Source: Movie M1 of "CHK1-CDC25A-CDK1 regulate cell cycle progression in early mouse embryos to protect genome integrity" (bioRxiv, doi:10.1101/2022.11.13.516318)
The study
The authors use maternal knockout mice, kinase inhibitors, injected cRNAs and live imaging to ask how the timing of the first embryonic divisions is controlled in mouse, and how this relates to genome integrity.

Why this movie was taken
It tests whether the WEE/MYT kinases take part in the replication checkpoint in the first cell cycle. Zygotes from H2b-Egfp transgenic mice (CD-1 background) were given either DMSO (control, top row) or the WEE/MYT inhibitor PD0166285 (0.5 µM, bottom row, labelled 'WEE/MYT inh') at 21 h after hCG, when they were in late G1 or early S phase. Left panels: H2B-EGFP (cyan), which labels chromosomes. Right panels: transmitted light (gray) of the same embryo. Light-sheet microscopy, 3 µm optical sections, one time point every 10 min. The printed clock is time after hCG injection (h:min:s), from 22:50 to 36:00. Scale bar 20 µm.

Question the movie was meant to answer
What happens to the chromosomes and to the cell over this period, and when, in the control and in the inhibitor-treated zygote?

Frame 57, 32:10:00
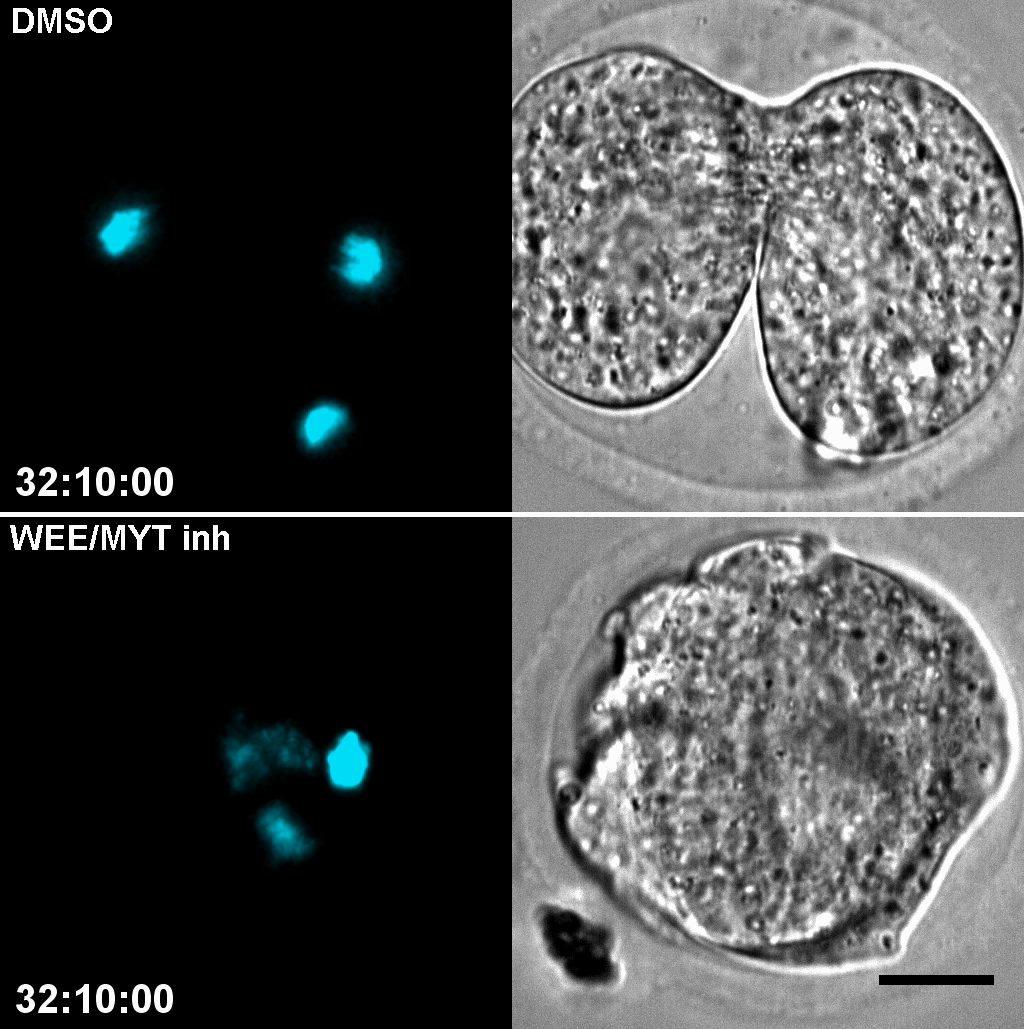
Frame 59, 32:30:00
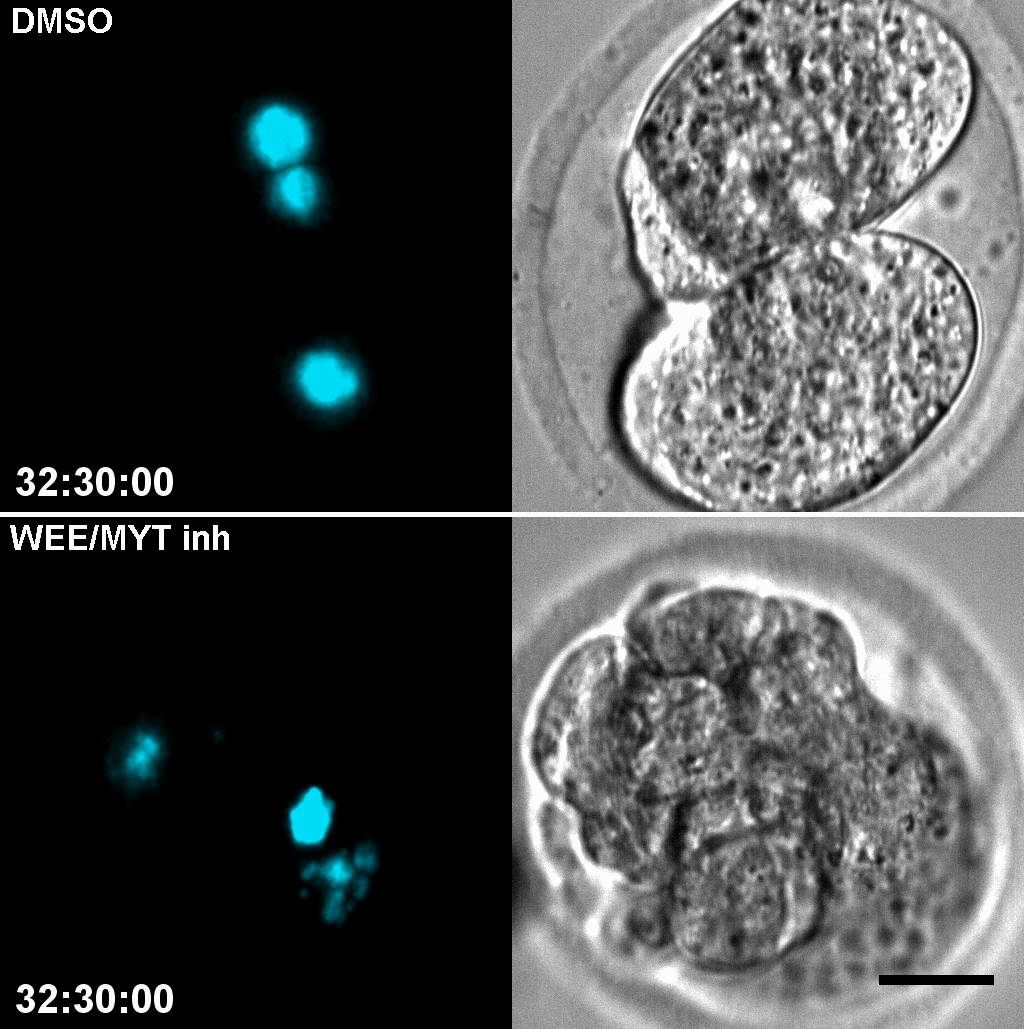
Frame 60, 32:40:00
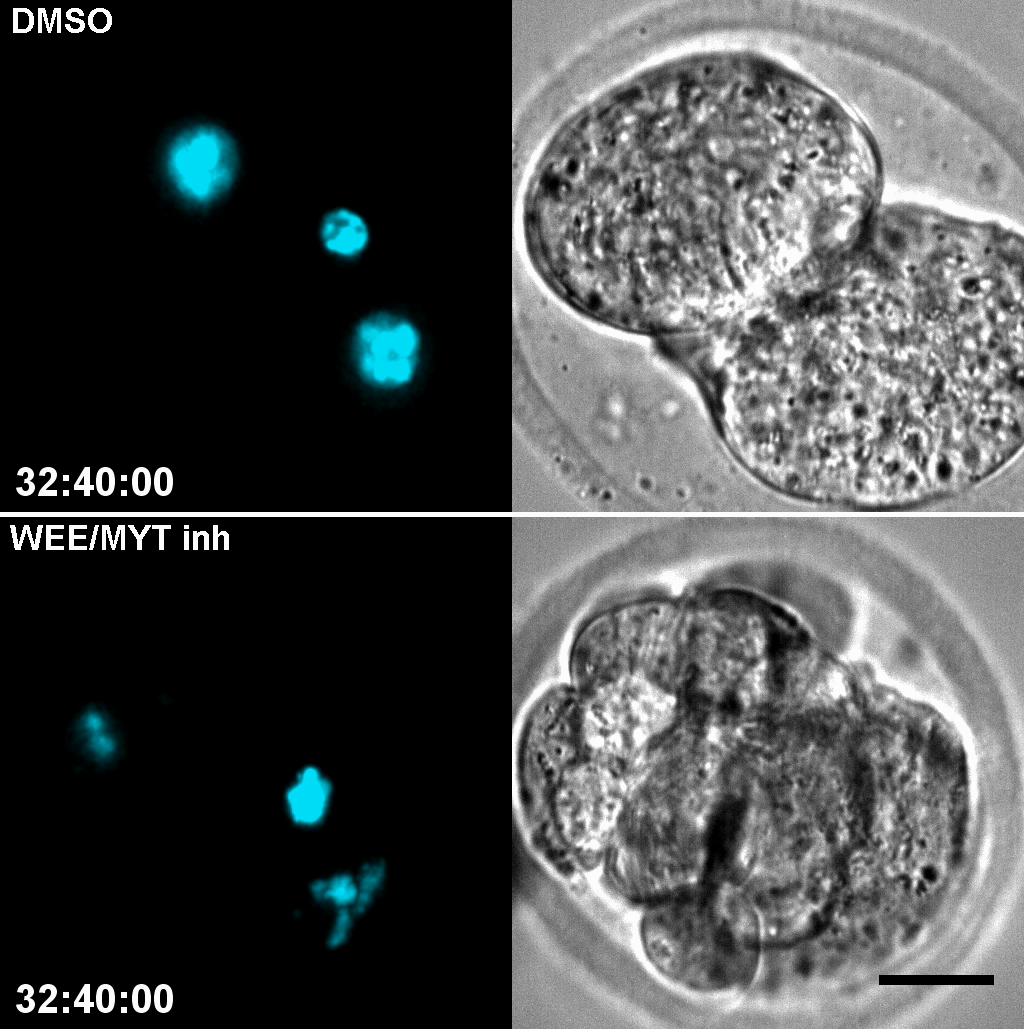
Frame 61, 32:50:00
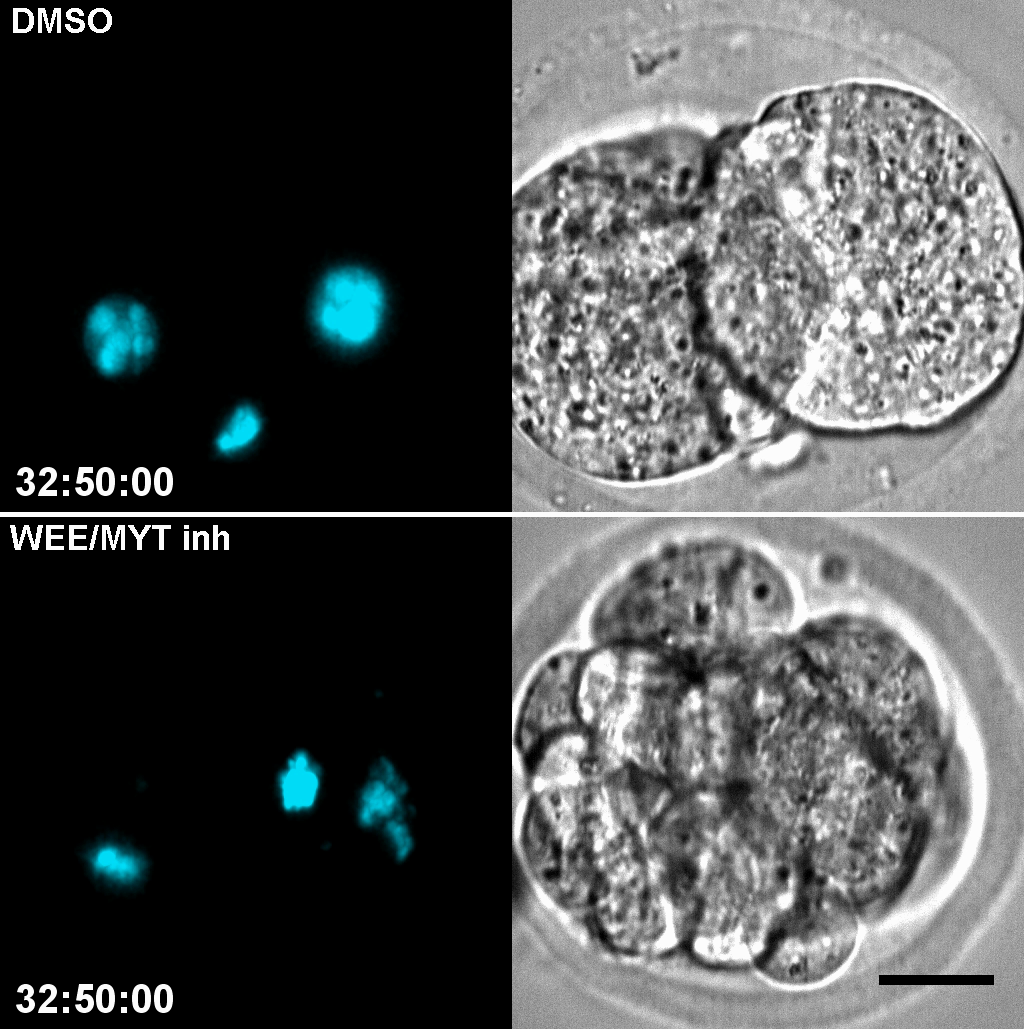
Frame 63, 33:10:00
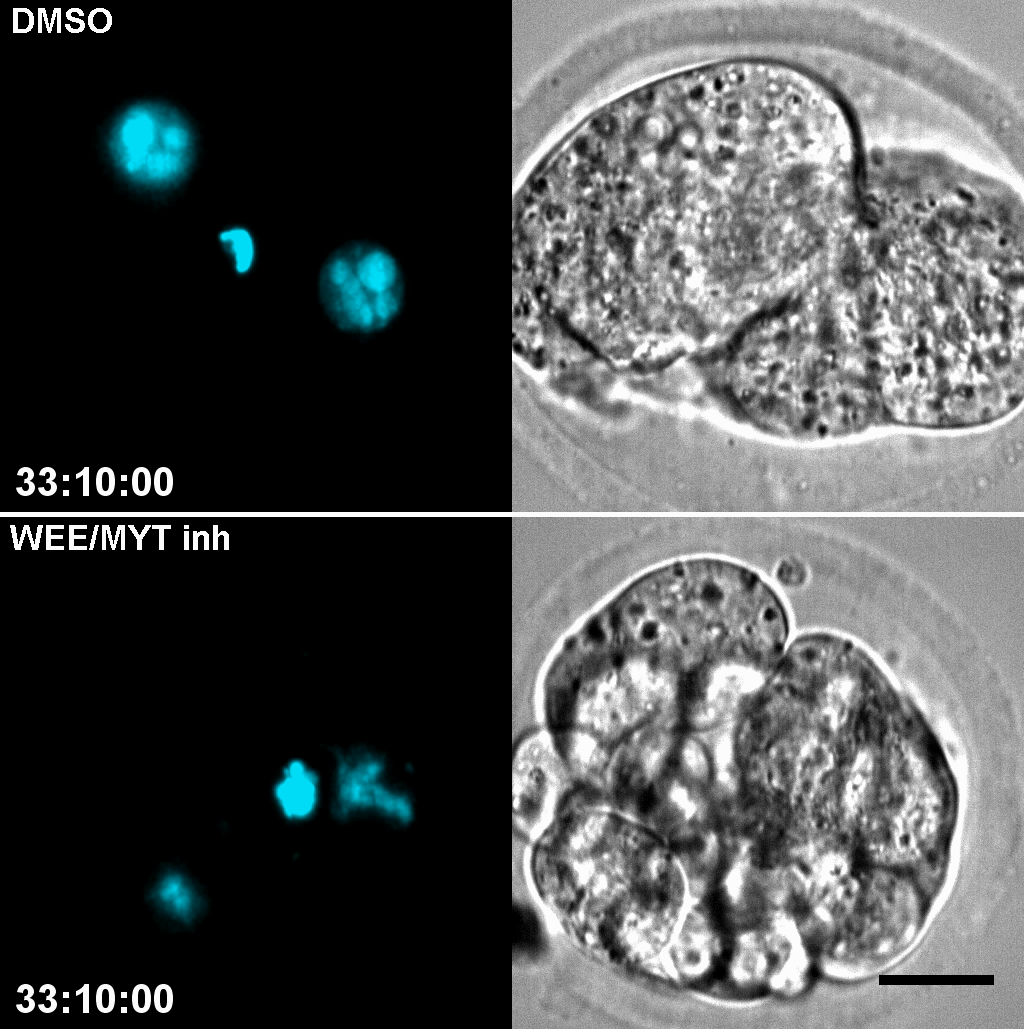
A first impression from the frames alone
The treated cell starts violent cortical lobing in the same 20-30 minutes in which the control cleaves, although it entered mitosis over six hours earlier. Seen: the treated cell stays almost perfectly round for about eight hours after its chromatin condenses. It flattens at about 31:40-31:50, is ruffled at 32:10 and deeply cleft by 32:30. The control is in late metaphase or early anaphase at 31:50 and furrowing at 32:00-32:10. Known: enucleated mouse eggs have been described as showing autonomous cycles of cortical activity near the time of cleavage. Inference: WEE/MYT loss may advance the nuclear cycle while leaving a cytoplasmic timer for cortical contractility unadvanced, so the two programmes come apart. Late slippage from a prolonged mitosis, apoptosis, or coincidence in a single pair of embryos are real alternatives.

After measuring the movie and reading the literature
Drugged zygote breaks up as control cleaves
In one pair of mouse zygotes, the one forced into mitosis about seven hours early kept its shape for about eight hours and broke into lobes just when its control cleaved, but one pair cannot show a shared clock, and late exit from mitosis or cell death explains it at least as well.

What decides between the explanations could not be tested: no CDK1, cyclin or death reporter was filmed, and one treated zygote can be timed. The one test available for exit from mitosis, re-formation of nuclei, came out negative.

The two embryos do what the first reader saw. The zygote given the WEE/MYT inhibitor condenses its chromatin between 23:30 and 23:40, about 6.8 hours before its control, and keeps a nearly circular outline until 31:20, with three brief excursions. Flattening at 31:30-32:00 exceeds those excursions in only one of four frames, and slightly. At 32:10 the surface is ruffled, and by 32:30 it is deeply cleft. The control has separated its chromosomes by 32:00 and is two cells at 32:10. The coincidence is real in 1 of 1 pair; lobing comes about 8.5 hours after condensation.

Roundness is only a partial clue. The control is irregular in later interphase and rounds up in mitosis, but both cells are also round early in the movie, before either condenses.

Movie M3 is informative, although genotype and treatment differ. Two of three embryos throw out many lobes at their own anaphases, 40 minutes apart; their nuclei re-form and most lobes are taken back. In those two cells violent lobing goes with mitotic exit and is not death. They lobe within three hours of condensation, however, and one was irregular throughout mitosis. In starfish oocytes, removal of cdk1 inhibition releases cortical contraction (abstract). I infer, without a test, that the treated cortex was released late from a failed mitosis (0.40). Treated chromatin stays small and lumpy while control nuclei expand within 50 minutes, and the cell becomes static and clear, so death after mitotic catastrophe is about as likely (0.38) and may be the same event continued.

The independent timer (0.12) rests on one match. Control mitotic entries span more than four hours (Fig. S3C); by eye, 6-7 of 18 controls would have cleaved within 20 minutes of this lobing. Nothing here favours the timer or excludes it.

The paper reports premature entry and that 8% of 24 divide. Its stills show the treated cell round at 32 h and lobed at 36 h, without comment. Against the nearest papers opened (PMC5575289; PMC6756125), what is left as new is one cell's lobing time.

A flaw to record: treated fluorescence at 28:20 is a shifted copy of that at 26:40. The bright body from 26:40 is probably debris. Neither explains the lobing.

The deciding data may already exist: lobing times in the 24 filmed treated zygotes, set against condensation and clock time.

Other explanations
1) Death after mitotic catastrophe, lobing being death-linked fragmentation: 0.38, effectively level with the best explanation and possibly its continuation. For: no nuclei re-form, the cell becomes nearly static from about 33:40 and clear. Against: 2 M3 cells with similar lobing survive. Untested: no death marker. 2) A cytoplasmic contractility timer not advanced by WEE/MYT loss (first reader): 0.12. For: match within about 10-20 min in 1 of 1 pair. Against: control entries span about 29.3-33.7 h (Fig. S3C); by eye 6-7 of 18 controls would cleave within 20 min of 32:05 if mitosis lasts about 1.6 h, so chance is about one in three; in M3 the 2 lobing cells start 40 min apart, each at its own anaphase, while the WT there is still in metaphase at 35:00. M3 does not separate nucleus from cortex, so it cannot exclude the timer. Untested: drug given at several times, enucleated halves. 3) Debris arriving about 26:40, drug precipitate or phototoxicity: 0.08. For: bright body appears mid-movie. Against: over 5 h pass before lobing, and the control was filmed alike. 4) Frame splice: about 0.02. One fluorescence duplicate exists elsewhere (24/34), but brightfield progresses plausibly through frames 53-60.

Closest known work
Nearest opened: PMC5575289 (passages), mouse first mitosis held long by Plk1 inhibition, with deteriorating spindle. Same: zygote in prolonged M phase. Differs: no early entry, no lobing in the passages read. PMC6756125 (opened, passages): CDK1-AF mice, premature mitotic events in S phase, chromosome fragmentation, early lethality. Same: loss of CDK1 inhibitory phosphorylation. Differs: no zygote cortex timing in the passages read. Left as new after these: only the time of lobing in 1 treated zygote, about 8.5 h after condensation. Not opened, abstracts only: PMC5636809 (starfish contraction waves on removal of cdk1 inhibition; nearest mechanism); PMC3763371 (Ect2, a Cdk1 substrate, links rounding to mitotic progression); PMC8982894 (periodic contraction waves in most mouse embryos only after second cleavage); PMC5650293 (Wee1 inhibition and prolonged mitosis in breast cancer cells). Autonomous cortical activity in enucleated mouse eggs was not found in two searches and stays a lead from memory.

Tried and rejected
Texture-threshold segmentation followed the zona and was replaced by edge tracing. Solidity from the traced edge was too smooth to inform. Outline values after about frame 57 were discarded. Frame-to-frame brightfield matching could not time onset in the control or in M3 mKO1, because the embryos roll and the baseline is low; M3 onsets are by eye. The unmasked all-pairs shift search missed the known 24/34 duplicate, so it cannot rule out others after 26:40. Re-formation of nuclei in the treated cell was tested and not seen. The argument that roundness marks mitosis was narrowed: both cells are also round early in interphase.

